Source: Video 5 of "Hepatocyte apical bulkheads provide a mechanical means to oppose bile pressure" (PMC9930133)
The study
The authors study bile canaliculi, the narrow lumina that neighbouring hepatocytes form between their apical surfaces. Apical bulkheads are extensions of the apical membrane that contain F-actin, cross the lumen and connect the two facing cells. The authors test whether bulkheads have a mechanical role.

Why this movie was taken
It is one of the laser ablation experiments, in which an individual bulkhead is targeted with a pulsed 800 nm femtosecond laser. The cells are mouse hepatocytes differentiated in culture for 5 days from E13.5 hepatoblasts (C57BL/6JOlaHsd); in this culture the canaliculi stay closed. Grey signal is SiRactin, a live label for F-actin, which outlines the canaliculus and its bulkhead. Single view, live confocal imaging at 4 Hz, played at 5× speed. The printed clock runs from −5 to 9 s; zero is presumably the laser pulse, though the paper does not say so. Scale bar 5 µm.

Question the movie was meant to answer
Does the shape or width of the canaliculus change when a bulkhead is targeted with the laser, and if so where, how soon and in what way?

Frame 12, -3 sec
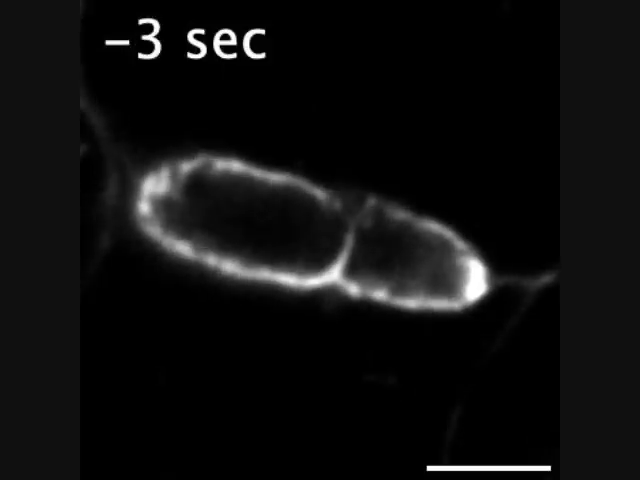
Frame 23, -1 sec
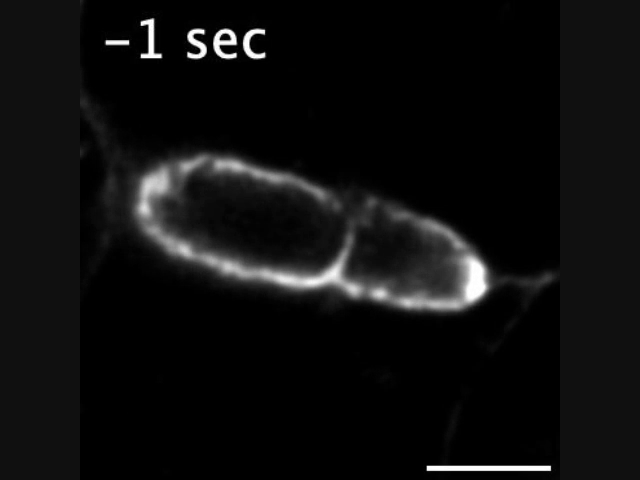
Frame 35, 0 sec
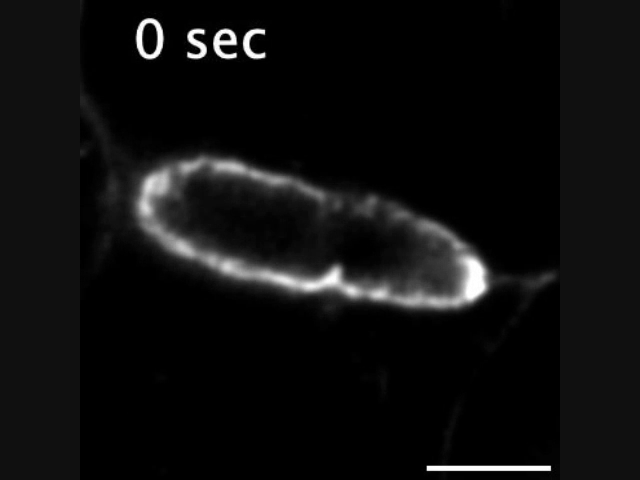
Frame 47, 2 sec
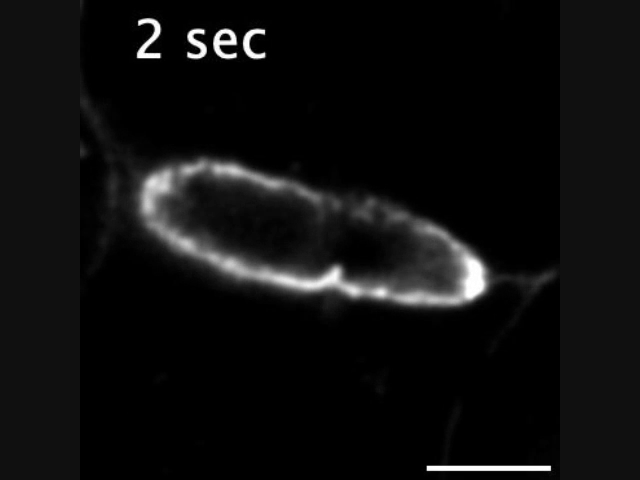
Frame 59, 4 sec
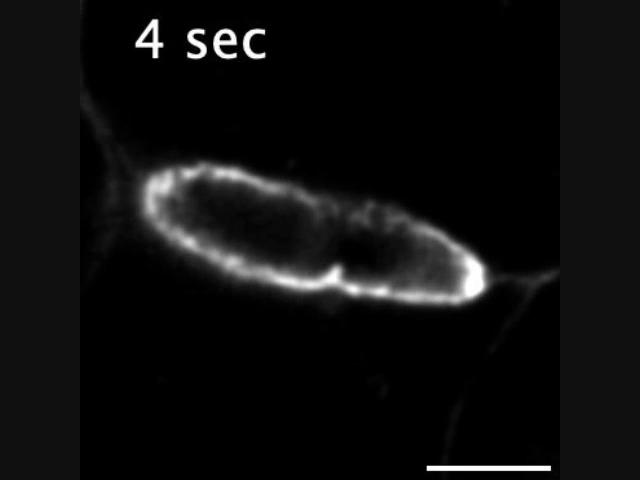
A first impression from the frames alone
Cutting the bulkhead makes both cells' walls spring outward locally within one image interval, with slight narrowing elsewhere. Seen: the strand is complete in frame 28 and a stump by frame 31. In that step the strongly labelled wall moves out about 0.15-0.2 µm and the weakly labelled one about 0.1 µm, against a baseline steady to about 0.03 µm. The movement fades within roughly 1.5-2.5 µm. Established: a severed load-bearing tether should let pressurised walls part fastest at its attachment. Inference: the bulkhead carried tension between the two hepatocytes, and the decay length reflects cortical tension, bending stiffness and pressure. The simultaneous small narrowing elsewhere (0.05-0.1 µm) suggests that fluid moves freely past the bulkhead.

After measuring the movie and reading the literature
Cut bulkhead lets canaliculus bulge; already reported
When the actin strand crossing a bile canaliculus is cut by laser, the walls at that spot move outward within a quarter of a second, which the source paper already reports, while the slight narrowing elsewhere is best explained mostly as the start of a leak.

A bile canaliculus is a pressurised lumen between two hepatocytes; the question is what holds its walls together. Here one actin-rich strand crossing the lumen is cut by laser. Tests that could not be run come first: there is no movie of the lumen control shot, no membrane label and only one optical plane.

The local parting of the walls is real, in 2 of 2 cuts measured. In this movie it falls between frames 29 and 30, one 0.25 s interval. The strongly labelled wall moves out by up to 0.20 µm against noise of about 0.01 µm, with a half-height width near 1.6 µm. The faint wall moves 0.03-0.15 µm beside the strand but cannot be followed at it, so the stated difference between the walls is not secure. Site width rises 0.172 µm here and 0.084 µm in Video 4, beyond all 16 earlier steps of each movie. Erasing the strand or imposing bleaching gives at most 0.05 µm of false movement at the strong wall. Punctured canaliculi narrow instead at the two places measured in Video 3. Tension in the bulkhead is the natural inference. Against generality, the paper reports expansion in only about 57% of attempts.

The narrowing elsewhere is real but small, 0.037 µm left and 0.049 µm right, in one movie. The reader took it as fluid moving past the bulkhead. A leak explains most of it: the canaliculus goes on deflating, and a line through the next six frames predicts nearly the whole step. A puncture alone narrows distant sites by almost 0.2 µm in one interval. Against this, the lines leave 0.013-0.017 µm unexplained, and Video 4, without deflation, shows residual narrowing of 0.008-0.016 µm near its noise, plus a transient dip at its far left. A minor redistribution of fluid is therefore not excluded. Even so, the strand is already gone, so nothing is shown about flow past an intact bulkhead. The decay length was not modelled and cannot be assigned to cortical tension, bending or pressure.

The source paper reports the main result: expansion within 250 ms, this movie named as an example, its kymograph in Fig. S2. It has the control the reader asked for, 21 lumen shots against 38 bulkhead shots, and a shell model. What remains is a displacement profile from one cut: a small quantitative addition, not a new finding.

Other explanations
A. Fluid redistribution at constant volume. For: the small residual steps of about 0.01-0.02 µm in both cut movies, and a transient -0.05 µm at the lower wall at two sampled far-left positions of Video 4 (region step -0.038 against -0.020 earlier, eight-frame mean only -0.005). Against: Video 4's residuals are near noise and partly transient; leakage predicts the main movie's step. About 25% as a minor contributor, 5% as the main cause. 
B. Strand loss or bleaching mimicking movement. Against: at most 0.05 of 0.17 µm in the simulated worst case. Not simulated for the faint upper wall. Under 3% as the whole effect. 
C. Shock or cavitation. Against: displacement lasts for seconds; lumen shots do not expand the canaliculus. About 2%. 
D. Drift or focus jump. Against: opposite walls part at one place, ends move 0.02 µm or less. A local out-of-plane change cannot be tested in one plane. Under 3%.

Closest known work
Nearest: PMC9930133 (source; opened). Same movie, same local expansion, same tension interpretation, with controls. Left as new: only a displacement profile and a small remote narrowing from one cut. PMC8329733 (opened): first description of bulkheads, proposed as load-bearing; no bulkhead cutting in the passages found. PMC10481669 (opened): cites the source for load-bearing bulkheads, studies disease; no cutting in the passages found. PMC11607689 (not opened; abstract): anisotropic canaliculi and hepatocyte differentiation.

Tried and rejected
First wall-registration run failed at several positions and its offsets were not zeroed; its compartment means and area integral were discarded and redone. An absolute-threshold wall detector crashed. Registration values 30 frames after the cut are unreliable and not used. Half-maximum site width in Video 4 jumped 0.61 µm because the upper peak switched structure; registration value used. Volume conservation cannot be tested from one plane. My first draft called Video 4's remote change simply near noise; the added test shows a small residual, so the leak explanation was lowered from 80 to 75%. Searches for tether cutting in a pressurised lumen gave nothing closer than the source.

